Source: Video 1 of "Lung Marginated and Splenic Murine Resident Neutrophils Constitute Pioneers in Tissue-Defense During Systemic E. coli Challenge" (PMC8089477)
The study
The authors inject fluorescent, heat-inactivated E. coli (K-12) bioparticles into the bloodstream of 6-8-week-old female C57Bl/6J mice and follow neutrophils in blood, bone marrow, lung and spleen over the first hour, using intravital microscopy, tissue slices and flow cytometry.

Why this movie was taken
It is lung intravital confocal microscopy (25x water objective) of the microvasculature in a living mouse given E. coli; no neutrophil depletion is mentioned for this movie. Red: neutrophils (injected anti-Ly6G-PE). Cyan: endothelial cells (injected anti-CD31). Yellow: E. coli particles. Single panel. The printed clock, time from start of imaging, runs from 0:00:00 to 0:06:30 (120 frames, so about 3.3 s apart if evenly spaced). The exact moment of injection relative to the clock is not stated; particles are already visible in the first frame. Scale bar 20 µm.

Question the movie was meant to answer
What happens to E. coli particles in the lung microvessels soon after injection, and how do neutrophils and endothelial cells behave in relation to them?

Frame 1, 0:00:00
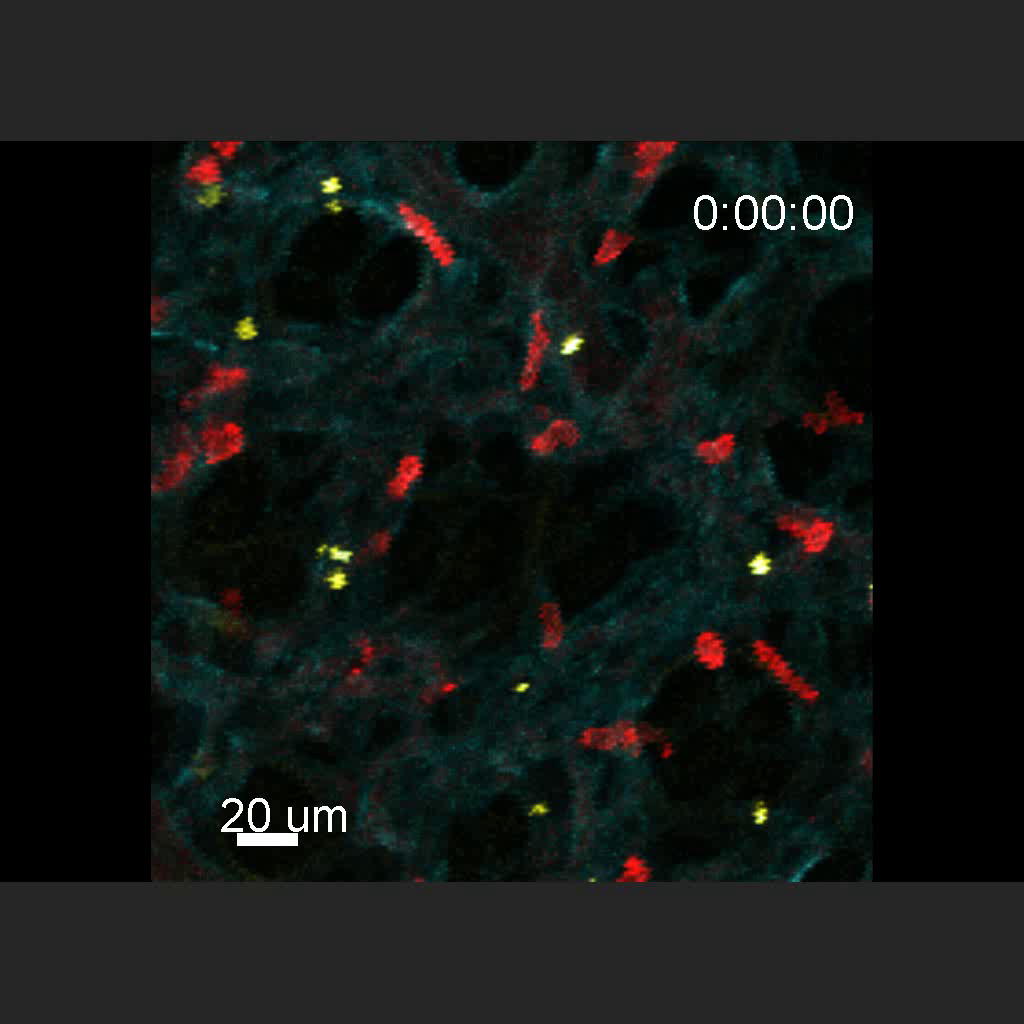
The lung's alveolar capillaries form a dense mesh around air sacs, seen here as CD31-labelled endothelium surrounding dark, mostly rounded air spaces. These vessels are often narrower than a neutrophil, so in healthy lungs neutrophils must deform to pass and transit slowly, building up a large "marginated" pool inside the vessels. Because the lung receives nearly the whole cardiac output, this pool can meet bacteria soon after they enter a vein. The experiment asks where injected E. coli particles stop, and whether neutrophils or endothelium hold them.

Some twenty Ly6G-labelled neutrophils already occupy this field. Several are rods about 20–25 µm long following the septal walls, as expected of cells squeezed into capillaries, while others are compact; their serrated edges probably come from tissue motion during scanning, not membrane ruffling. About ten E. coli spots are present too, several of them a few micrometres across, larger than a single bacterium and so perhaps clumps. Most lie on the CD31 mesh away from any labelled neutrophil, although one abuts a neutrophil and another sits a few micrometres from an elongated one. Their compact outlines suggest they are slow or arrested, perhaps lodged or bound to endothelium, but one frame cannot establish arrest, adhesion or uptake.

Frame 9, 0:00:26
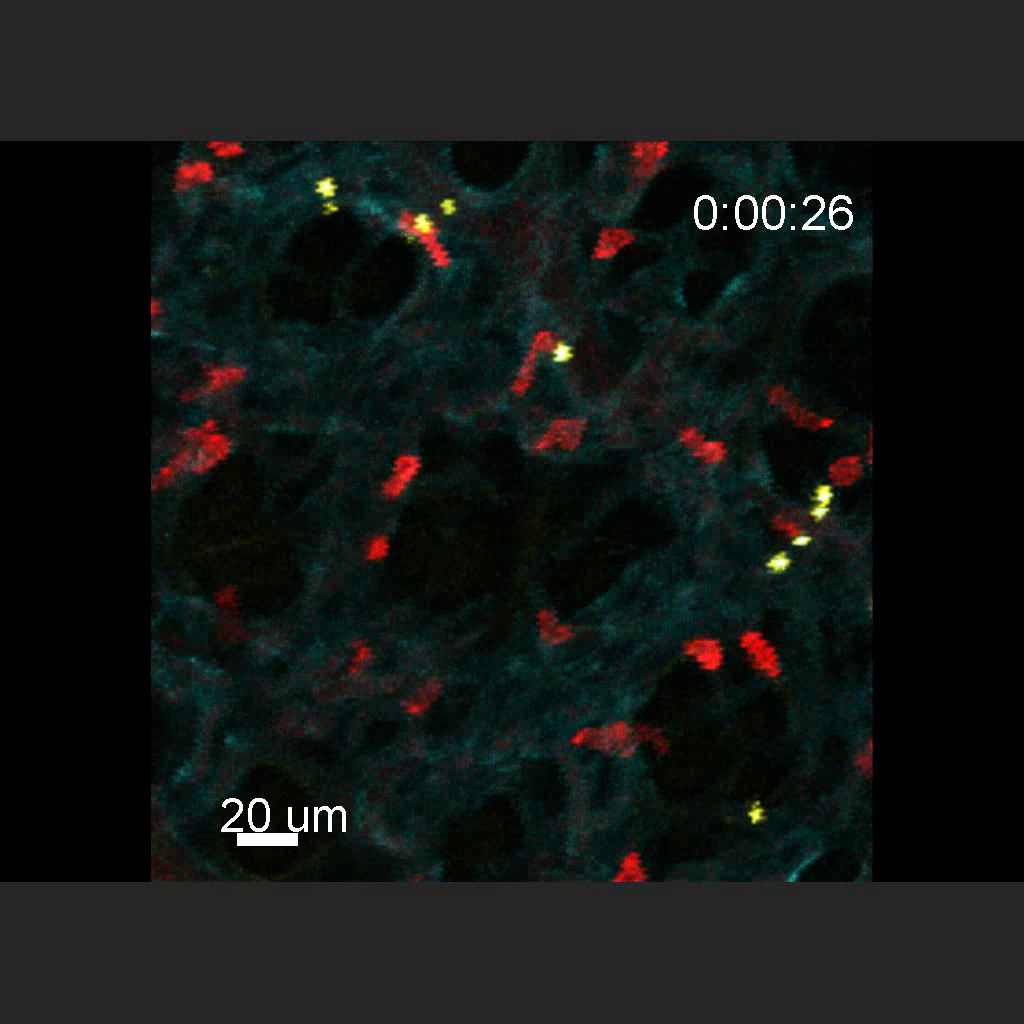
Capillary flow is still carrying most E. coli particles through, while a few have stopped, some of them at neutrophils. Many spots appear in one frame and are gone three seconds later, whereas four sites hold particles throughout, so the earlier inference of arrest from compact outlines was too broad.

Beside the central elongated neutrophil, a particle several micrometres away ends up touching it. The neutrophil's near end bends toward the particle, which also shifts slightly, so active reaching and particle drift may both contribute. Another particle reaches the rod-shaped neutrophil beside the upper air space by 0:00:20 and is still there at 0:00:26. This could be capture or simply lodging where the cell narrows the vessel.

In the final step, one of two adjoining neutrophils on the opposite side of the field apparently shifts about 20 µm as several particles appear nearby. That speed suggests flow, not crawling. Another neutrophil gradually shortens from a long rod. Uptake is not shown.

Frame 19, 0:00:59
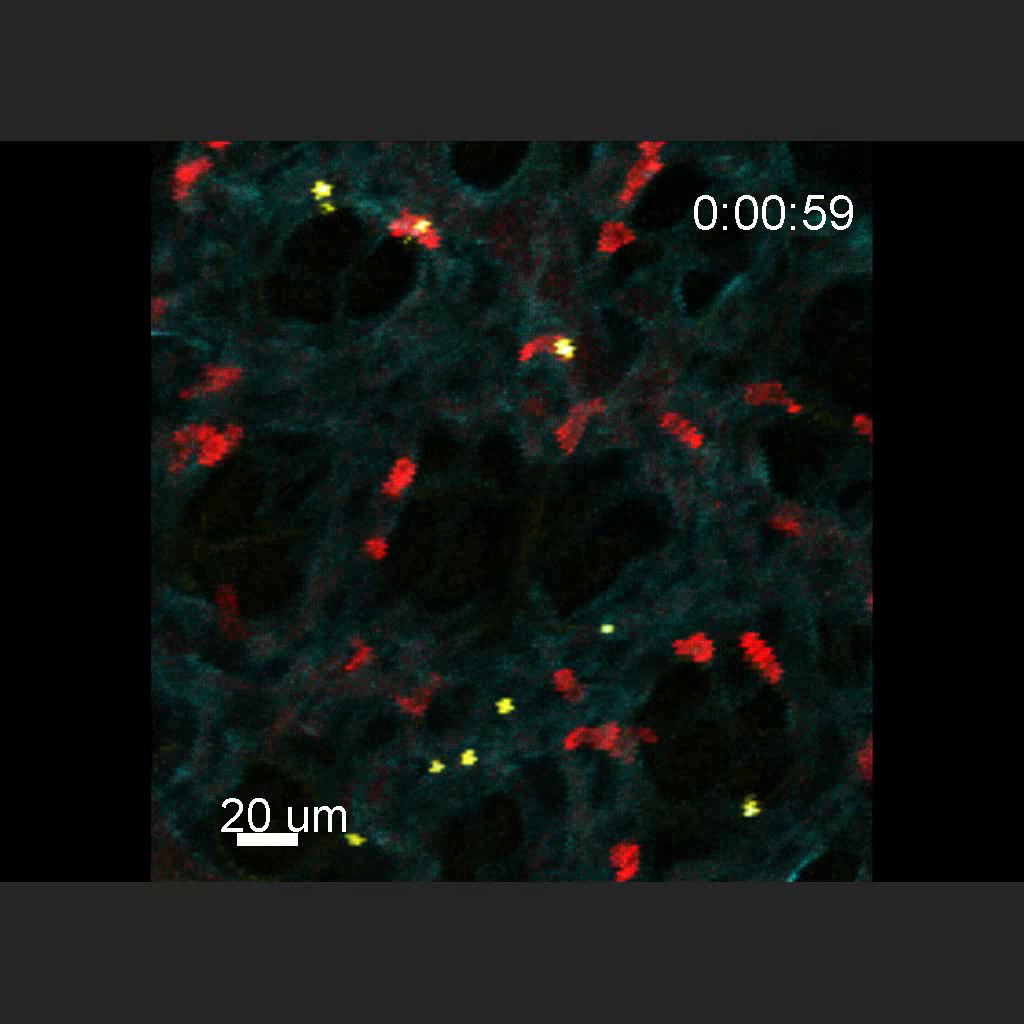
Neutrophils appear to be holding two particles as blood continues to carry others past. The central neutrophil draws its far end in by roughly 10 µm over about 30 seconds, shortening from a rod to an arch against an almost stationary particle. This gradual change strengthens the case for active movement, probably actin-driven, over particle drift. The neutrophil beside the upper air space also becomes compact around its particle. Both could be early engulfment, but overlap cannot separate internal from surface-bound particles.

Other arrests do not last. Near the opposite septum, the particle held since the start is gone by 0:00:29, just as a neighbouring neutrophil leaves. A bright cluster then pauses about 30 µm farther along until 0:00:36 and leaves too, consistent with reversible lodging. Particles beside another central neutrophil at 0:00:49–0:00:52 are gone by 0:00:59, so contact alone does not ensure capture.

Two sites hold particles without a labelled neutrophil, so endothelium, an unlabelled cell or a narrow vessel may retain them. A lower neutrophil hops about 15 µm between 0:00:36 and 0:00:43, then nearly stops, more like flow-driven transit between capillary constrictions than steady crawling.

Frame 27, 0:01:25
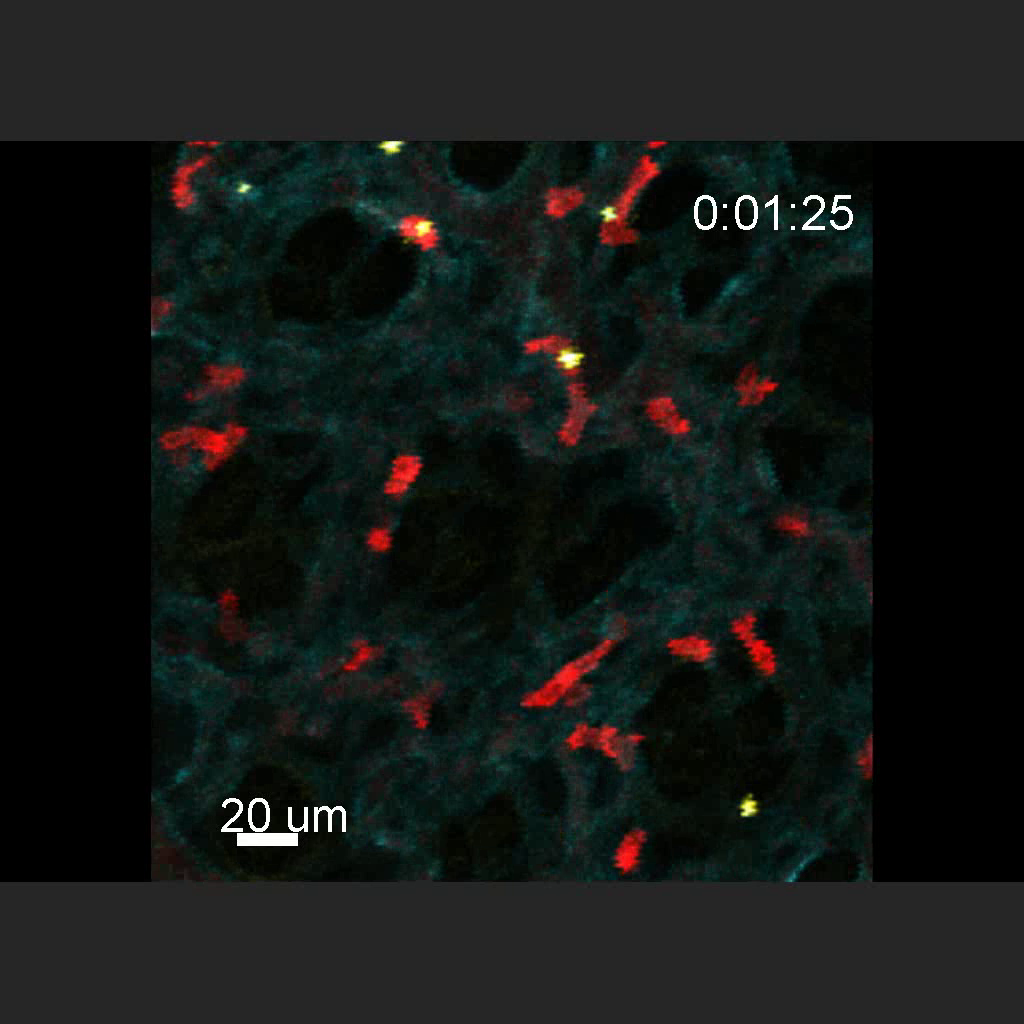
Blood flow is now delivering neutrophils as well as clearing loose particles. At 0:01:15 three Ly6G profiles appear along the margin of the central air space: several cells, or one moving cell sampled more than once. A neutrophil lies farther along this route at 0:01:22, and by 0:01:25 a rod nearly 40 µm long lies about 20 µm beyond. At micrometres per second it is carried, not crawling; its length probably combines squeezing with motion during scanning. Another neutrophil arrives near the upper septum by 0:01:15 and stays.

The particle at the central arched neutrophil remains, shifting about 3 µm, while a second neutrophil's near end gradually closes a gap of roughly 10 µm toward it. This suggests active extension, though chemotaxis is unproven. The neutrophil beside the upper air space has kept its particle for about a minute.

Of the two neutrophil-free sites, one loses its cluster by 0:01:12 while the other holds, so retention there can be reversible.

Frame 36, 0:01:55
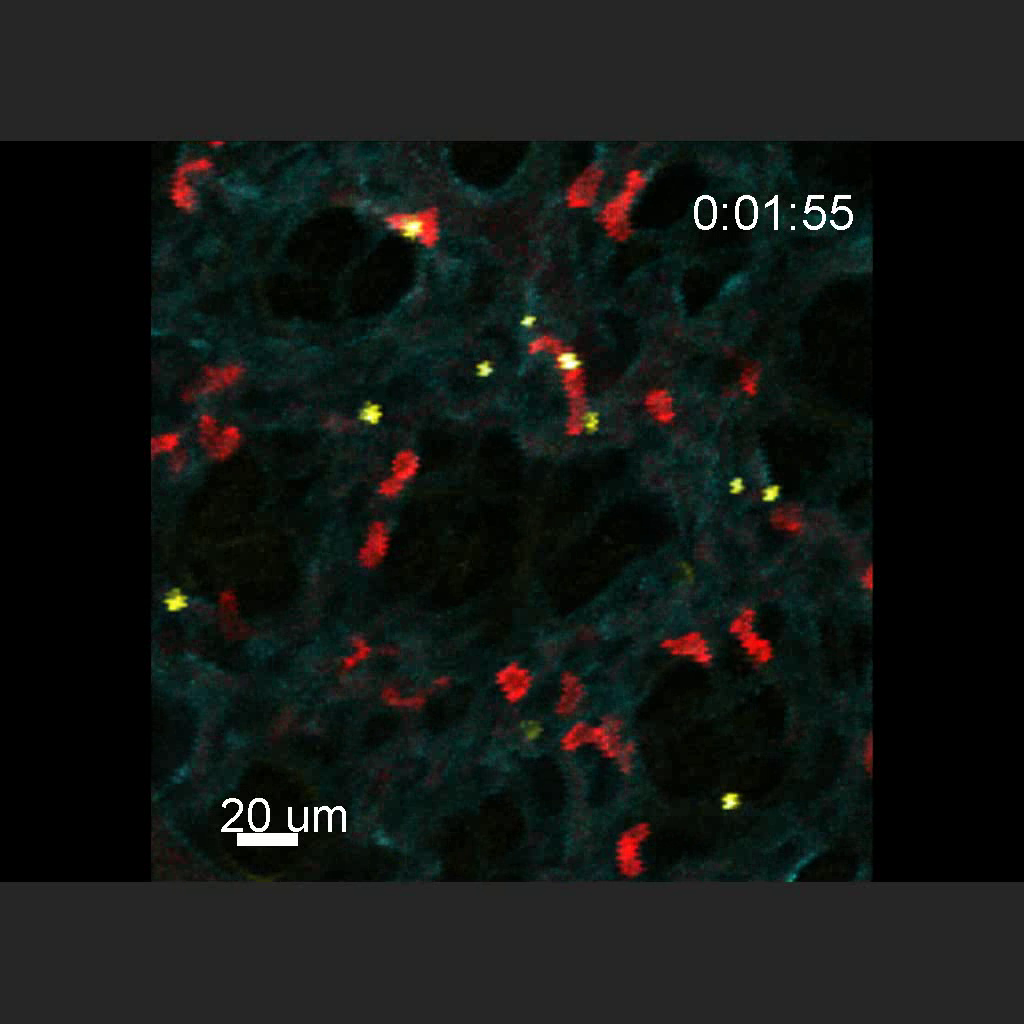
Neutrophils carried in by flow are stopping in the capillaries, and the two firmest particle contacts persist. The nearly 40 µm rod below the central air space is, by 0:01:28, apparently a compact cell about 12 µm across that then stays put. It has probably lodged or adhered, its roundness suggesting release from squeezing. Another long neutrophil crosses near the central pair in a single frame, so arrest is not universal.

The second central neutrophil now reaches the particle while its far end barely moves, so the cell has extended rather than drifted; both neutrophils contact it through 0:01:55. The neutrophil beside the upper air space has held its particle for about 90 seconds, and from about 0:01:38 the particle creeps roughly 4 µm along the air-space rim, still touching the cell. A particle touching another upper neutrophil, by contrast, is gone by 0:01:32. A neutrophil beside the central air space lengthens without a visible particle, so shape change need not mean a response to bacteria.

The remaining neutrophil-free particle slides about 6 µm in the last ten seconds, suggesting loosening or transport by an unlabelled cell. Several particles appear together at 0:01:55, so delivery continues.

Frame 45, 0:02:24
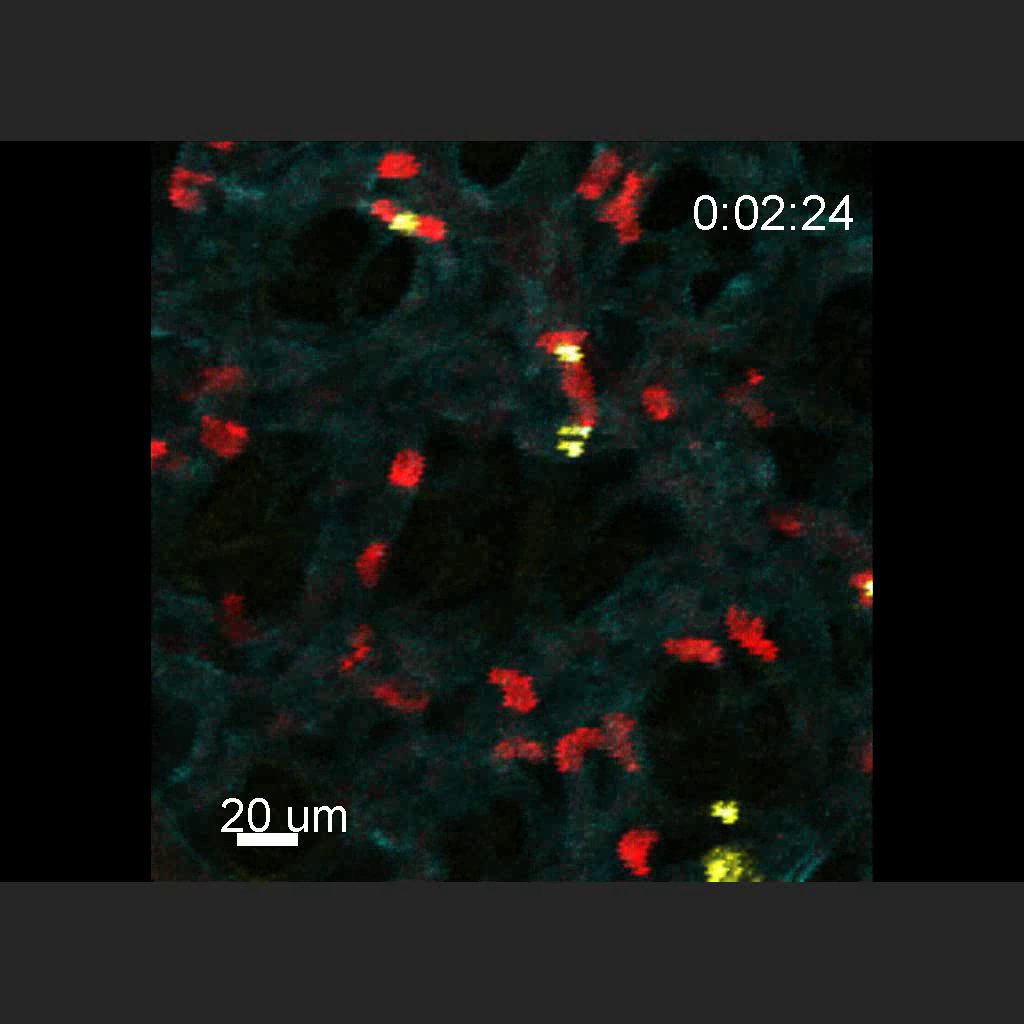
Three neutrophils now appear to be holding particles, and the upper one is moving along its vessel with them, while blood flow clears most of the rest. Nearly all the loose particles seen at 0:01:55 are gone by 0:01:58; a cluster beside another neutrophil at 0:02:04 has left by 0:02:11. By contrast, a particle at a neutrophil at the field's margin, present by 0:02:04, stays for about 20 seconds.

The neutrophil beside the upper air space, now in contact for two minutes, pushes its front about 6 µm past its particle along the air-space rim, and the particle follows by 3–4 µm. Ly6G signal on both sides of the particle therefore fits a cell crawling forward with attached bacteria as well as one spreading around them; internalization remains unproven. The central pair still flanks its particle, which shifts a few micrometres toward the first neutrophil. A cluster that arrived at the pair's other end at 0:02:21 is too new to call captured.

The neutrophil-free particle shifts only about 4 µm, so its earlier slide did not lead to release. A lower neutrophil probably hops 20–25 µm before 0:02:11, and another appears beside the upper particle-bearing cell at 0:02:24, so marginated cells are still being redistributed.

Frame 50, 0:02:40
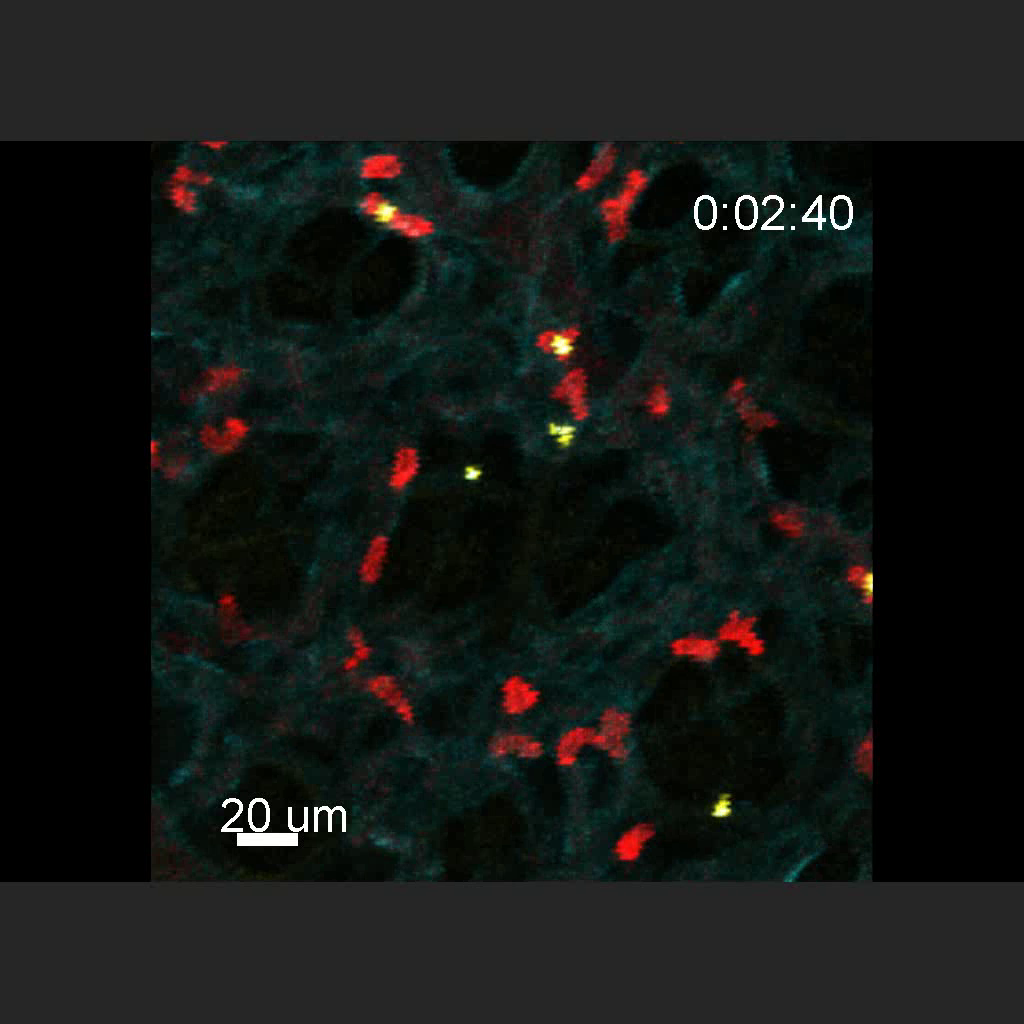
The first central neutrophil now seems to be the main holder of its particle, while its partner lets go. Its Ly6G signal increasingly surrounds the particle, consistent with early engulfment, though the particle could still lie above or below the cell. By 0:02:37 the second neutrophil's near end has drawn back 3–4 µm, while the first cell and its particle shift about 2 µm the other way, leaving a gap of about 4 µm. The second cell's extension thus led to contact but not lasting attachment.

The upper neutrophil keeps advancing along the air-space rim, and its particle moves 5–6 µm with it in 16 seconds. Steady joint movement fits crawling with firmly attached bacteria, although slow squeezing by flow remains possible.

The cluster at the pair's other end drifts 5–7 µm away by 0:02:31, then returns by 0:02:40. It is probably loosely tethered to vessel wall or an unlabelled cell and rocked by flow, rather than gripped by the neutrophil. A cluster touching a lower neutrophil at 0:02:31 has left it three seconds later, and the large one at the field's bottom is gone too. The marginal neutrophil keeps its particle, as does the neutrophil-free site.

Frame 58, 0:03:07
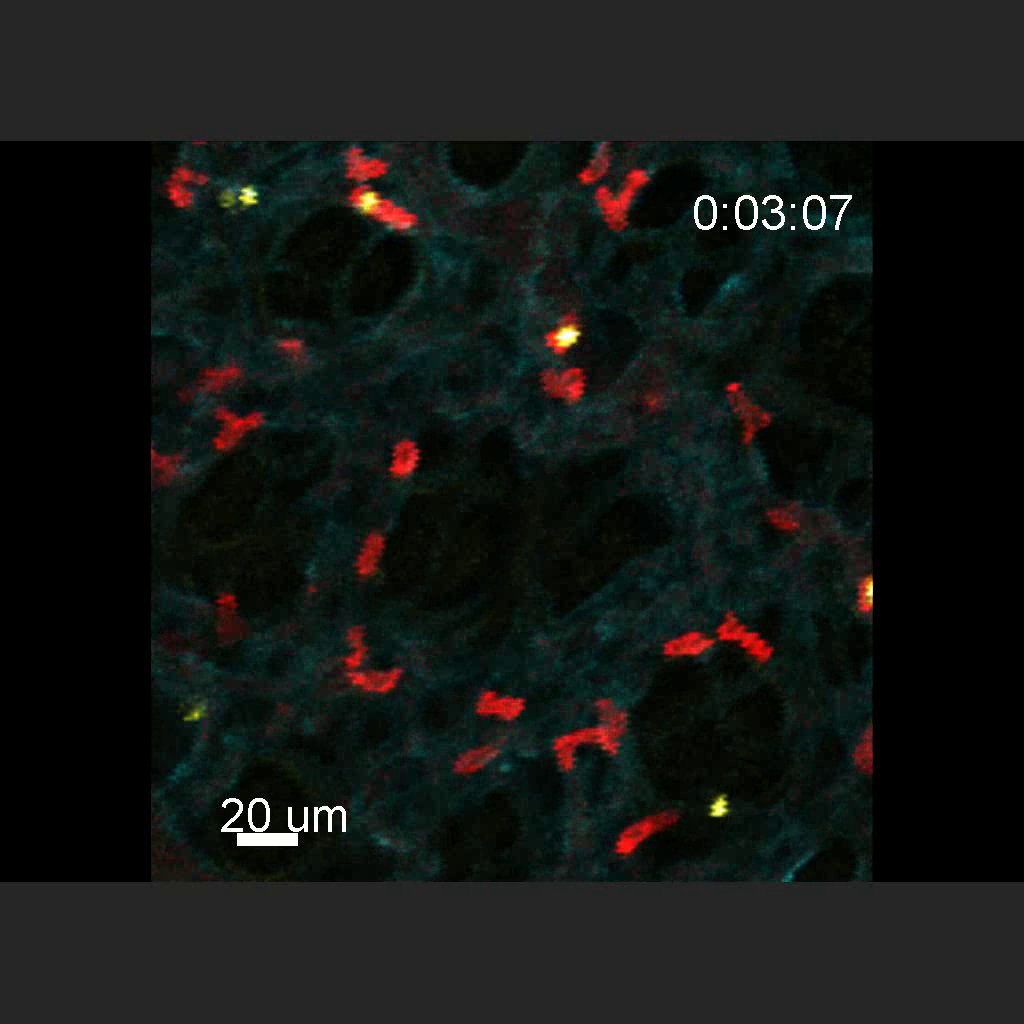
Marginated neutrophils are now reshaping and creeping slowly, some of them with bacteria, while blood continues to clear loose particles. The upper neutrophil and its particle advance together by 5–6 µm along the air-space rim. The bottom neutrophil gradually lengthens by about 8 µm toward the long-lived neutrophil-free particle, roughly halving the gap, while its far end stays almost fixed. This suggests active extension, but the vessel may dictate its direction, and there is no contact yet. Of two lower neutrophils, one glides about 12 µm and the other 6–7 µm in the same general direction. Their steady progress differs from earlier hops and could be crawling, perhaps helped by flow.

The first central neutrophil stays compact around its particle and shifts 2–3 µm with it, supporting attachment, with early engulfment possible. Its partner rounds up, still separated. The cluster beyond the partner is gone by 0:02:44, confirming weak retention; particles touching two other neutrophils also vanish within one or two frames. The marginal neutrophil has kept its particle for about a minute. Near the upper corner, a new cluster persists from 0:02:50 without touching a labelled neutrophil, so vessel wall, an unlabelled cell or a constriction may hold it.

